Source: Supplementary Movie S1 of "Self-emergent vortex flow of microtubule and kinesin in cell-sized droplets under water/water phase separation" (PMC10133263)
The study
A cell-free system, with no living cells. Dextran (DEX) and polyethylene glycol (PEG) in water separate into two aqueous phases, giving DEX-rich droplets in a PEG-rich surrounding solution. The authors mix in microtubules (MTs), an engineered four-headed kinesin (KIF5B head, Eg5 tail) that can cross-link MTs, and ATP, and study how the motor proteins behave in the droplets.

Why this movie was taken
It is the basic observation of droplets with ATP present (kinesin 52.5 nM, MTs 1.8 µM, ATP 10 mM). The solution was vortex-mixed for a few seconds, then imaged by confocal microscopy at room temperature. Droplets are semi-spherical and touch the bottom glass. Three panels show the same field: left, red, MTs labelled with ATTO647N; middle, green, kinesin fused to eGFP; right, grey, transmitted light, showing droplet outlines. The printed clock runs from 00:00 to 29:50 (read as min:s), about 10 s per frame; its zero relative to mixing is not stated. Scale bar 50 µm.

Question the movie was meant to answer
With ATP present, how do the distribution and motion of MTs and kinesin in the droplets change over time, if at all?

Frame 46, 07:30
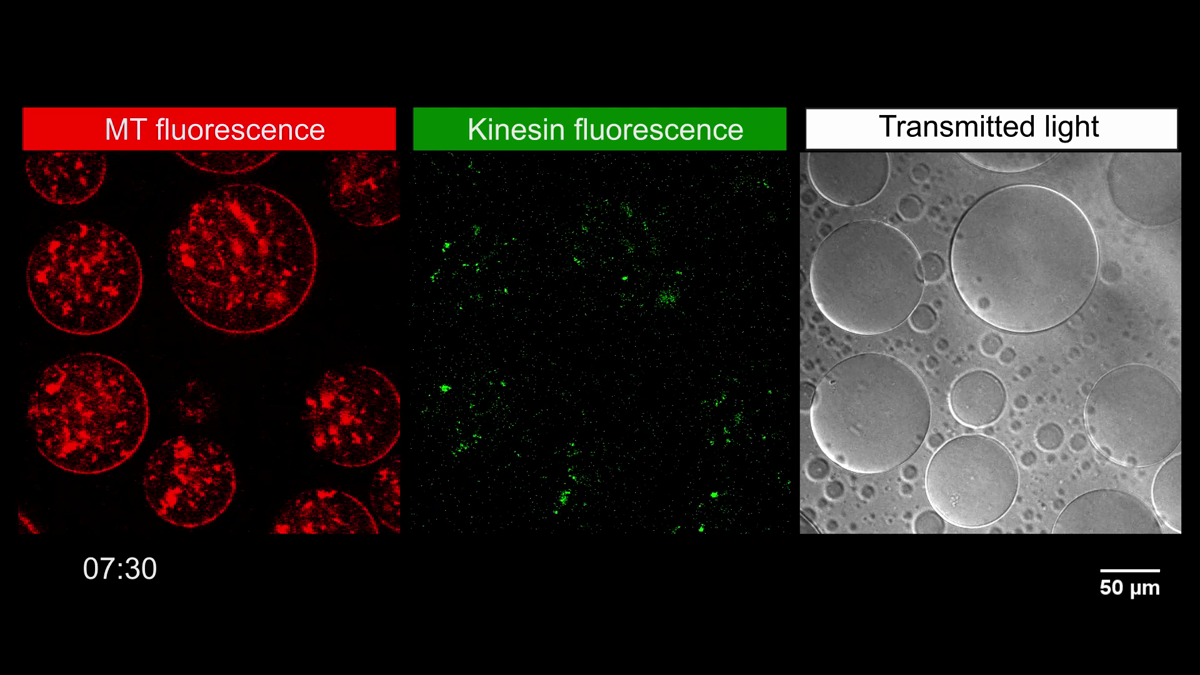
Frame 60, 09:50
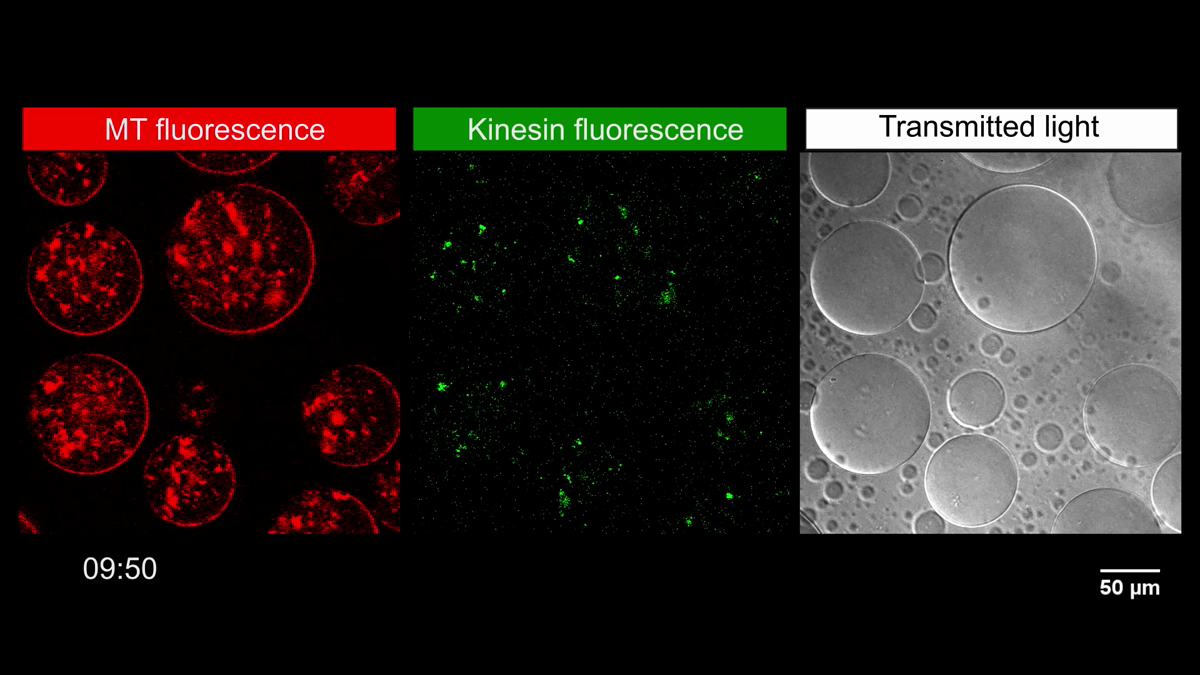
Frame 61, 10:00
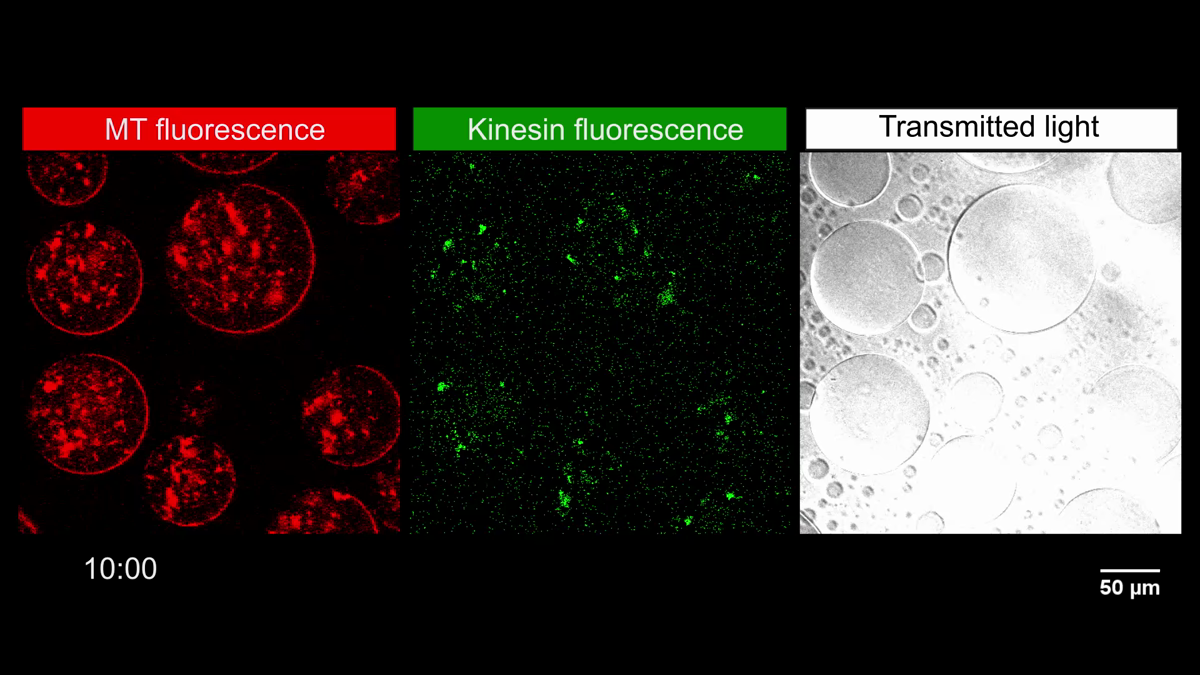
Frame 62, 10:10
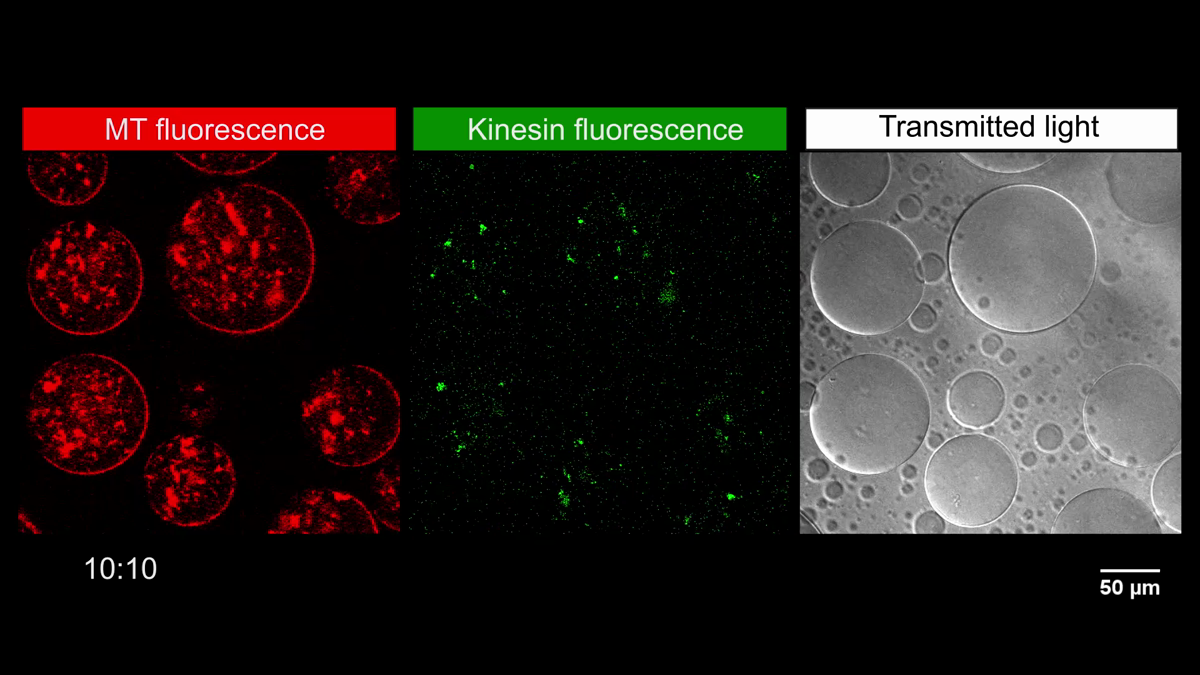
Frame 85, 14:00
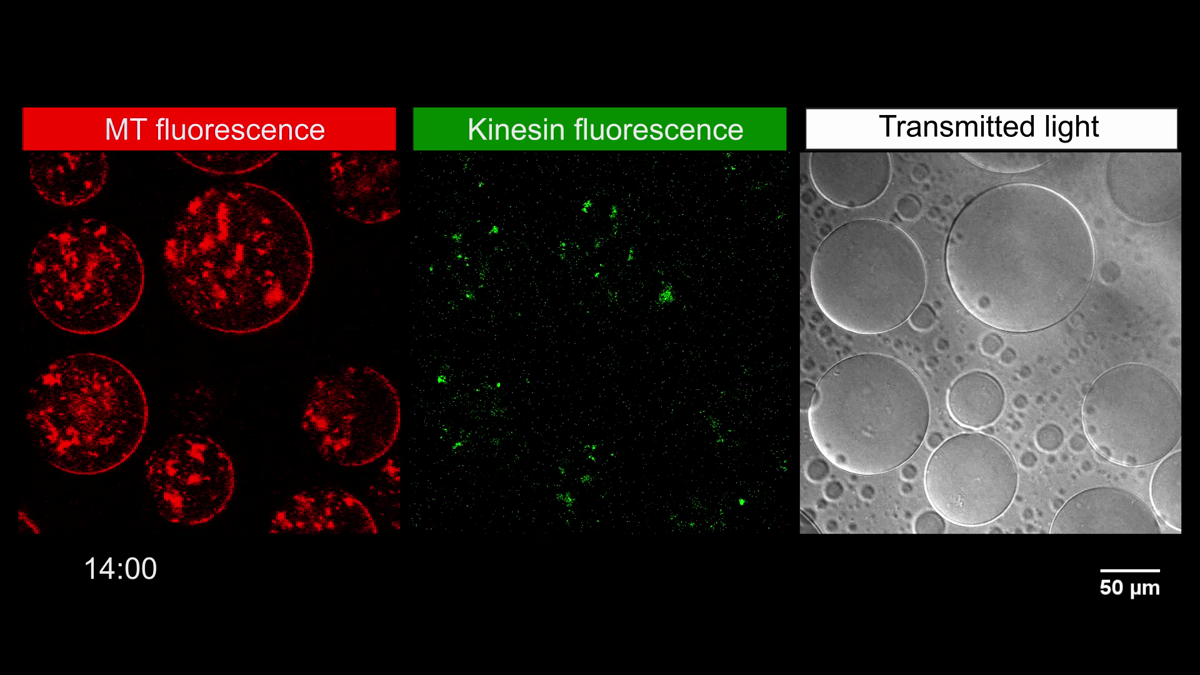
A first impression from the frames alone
Separate droplets choose the same axis: caps and streams are aligned across the field. Seen: streams run in about the same direction and the bright rims lie on about the same side in several unconnected droplets. Inference: spontaneous motor-driven symmetry breaking should pick random directions, so a shared cue must exist, such as slow outer flow, a temperature or composition gradient, chamber tilt, or hydrodynamic coupling between neighbours. This is the strongest challenge to a purely internal drive, or else shows that active droplets read a weak external bias.

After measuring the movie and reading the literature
Neighbouring motor-driven droplets point the same way
In two recordings, separate droplets stirred by molecular motors build their bright caps on nearly the same side and turn together towards it, an alignment the authors already mention and ascribe, without measuring it, to neighbours influencing one another.

What is missing first: no movie rotates the chamber, changes scan direction or isolates a droplet, so the cause of the alignment is untested.

These droplets contain microtubules and a cross-linking kinesin. With ATP, the cortex flows along the interface to one side, piles up as a cap and returns through the middle. If each droplet broke symmetry alone, caps should point at random.

They do not. In S1, 5 of 5 well-covered droplets share a rim direction, with order 0.97 at the start and 0.99 at the end (p = 0.0004 for four droplets late on). Interior streams, measured separately, ran left, opposite the caps, in 7 of 7 droplets over frames 62-120, but only in 3 of 7 at the end. The cropped droplet H does not follow, and the lower-left fragment shows too little rim to count. S2 repeats the alignment in 4 of 4 droplets, going from almost no asymmetry to order 0.98, although one of its four streams runs the wrong way. The nine static S4 droplets share no direction.

This is not new. The paper says neighbouring vortices synchronise. A referee raised this exact puzzle, and the authors answered that random directions align later, while conceding too little data to claim it.

Does a shared external cue follow? Bulk outer flow is not it: background drift is about 0.5 nm/s in S1 and zero in S2. A single uniform cue also fails in Fig. 3c, where 4 of 11 droplets point left, 6 right and 1 up-right; near pairs agree and far pairs oppose. That suits local coupling, and related kinesin droplets do couple to outer fluid over long distances (PMC8263611).

Coupling alone leaves gaps. S1 is already aligned at clock zero, though that may be well after mixing. Then 6 of 6 measured rims turn counterclockwise by 30-85 degrees, and in S2 4 of 4 turn clockwise. The group directions end at -9 and +10 degrees, near camera horizontal, as do S3's cap and the Fig. 3c axis. A weak cue fixed to the slide, stage or scan would do this. But the pattern was noticed afterwards in a handful of fields, display rotation is unknown, the sign varies, and individual droplets end up to 36 degrees away.

Verdict: alignment confirmed; the need for a shared influence supported, its external nature not shown; main finding already in the source. What remains is a modest lead, the common turning and a possibly fixed axis, testable by rotating the chamber.

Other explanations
External or instrument-fixed axis (slide edge, evaporation, tilt, stage or scan geometry), 40%. For: group directions turn in opposite senses in S1 and S2 yet end at -9 and +10 deg; the S3 cap is at right; Fig. 3c nematic axis is -7 deg (S = 0.73, p = 0.001); one Fig. 4b cap is at left by eye. Against: post hoc, about five fields of unknown independence, display rotation and cropping unknown; sign flips between fields and between neighbours in Fig. 3c, whose largest droplet is at 66 deg; S1 F ends at -36 and S2 c at +28.
Laser-scan forcing is part of this rival and untestable here: scan direction is not reported in the text I read, and S4 has no flow to steer.
Bulk outer flow, <5%: median drift ~0.5 nm/s, and A and B move oppositely (-10, +6 px).
Optical, focus or bleaching artefact, <5% for the late caps: jets mostly oppose rims, S4 shows no common side. It may contribute to the weak early S1 bias (contrast 0.4).
Chance, <2%: p = 0.0004 in S1, repeated in S2.

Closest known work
PMC10133263 (source, opened; nearest): same alignment, in words and Fig. 3c. Different here: angles over time, order parameter, common turning, cross-field axis.
PMC8263611 (opened by passages): kinesin-microtubule droplets in oil; inner and outer flows couple over up to ~1.4 mm. Same: coupling across the interface. Different: my keyword search found nothing on neighbouring droplets or a shared axis.
PMC7349012, PMC7173961 (search abstracts only): symmetry breaking and flows in actomyosin droplets; no inter-droplet alignment mentioned.
PMC7562928 (abstract only): synchronised neighbouring interfaces, a microfluidic system without motors.
Left as new: only the common turning and the possible shared axis.

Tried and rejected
Whole-field PIV maps: too small and noisy for angles, replaced by per-droplet correlation. First S1 mask cut off the panel bottom; D and the fragment redone, removing D's earlier irregular angles. Common drift as driver: rejected. Arrangement radial to the big droplet in Fig. 3c: not supported, arrows above it point sideways. Reader's claim covering 'all large droplets': narrowed, because H does not follow and the fragment is uninformative. Droplet A moves about 8 um away from its cap in S1, unlike the paper's sink-ward translation; noted, not pursued. Literature searches found no other report of neighbour-aligned cytoskeletal droplets; coverage is limited to open titles and abstracts.

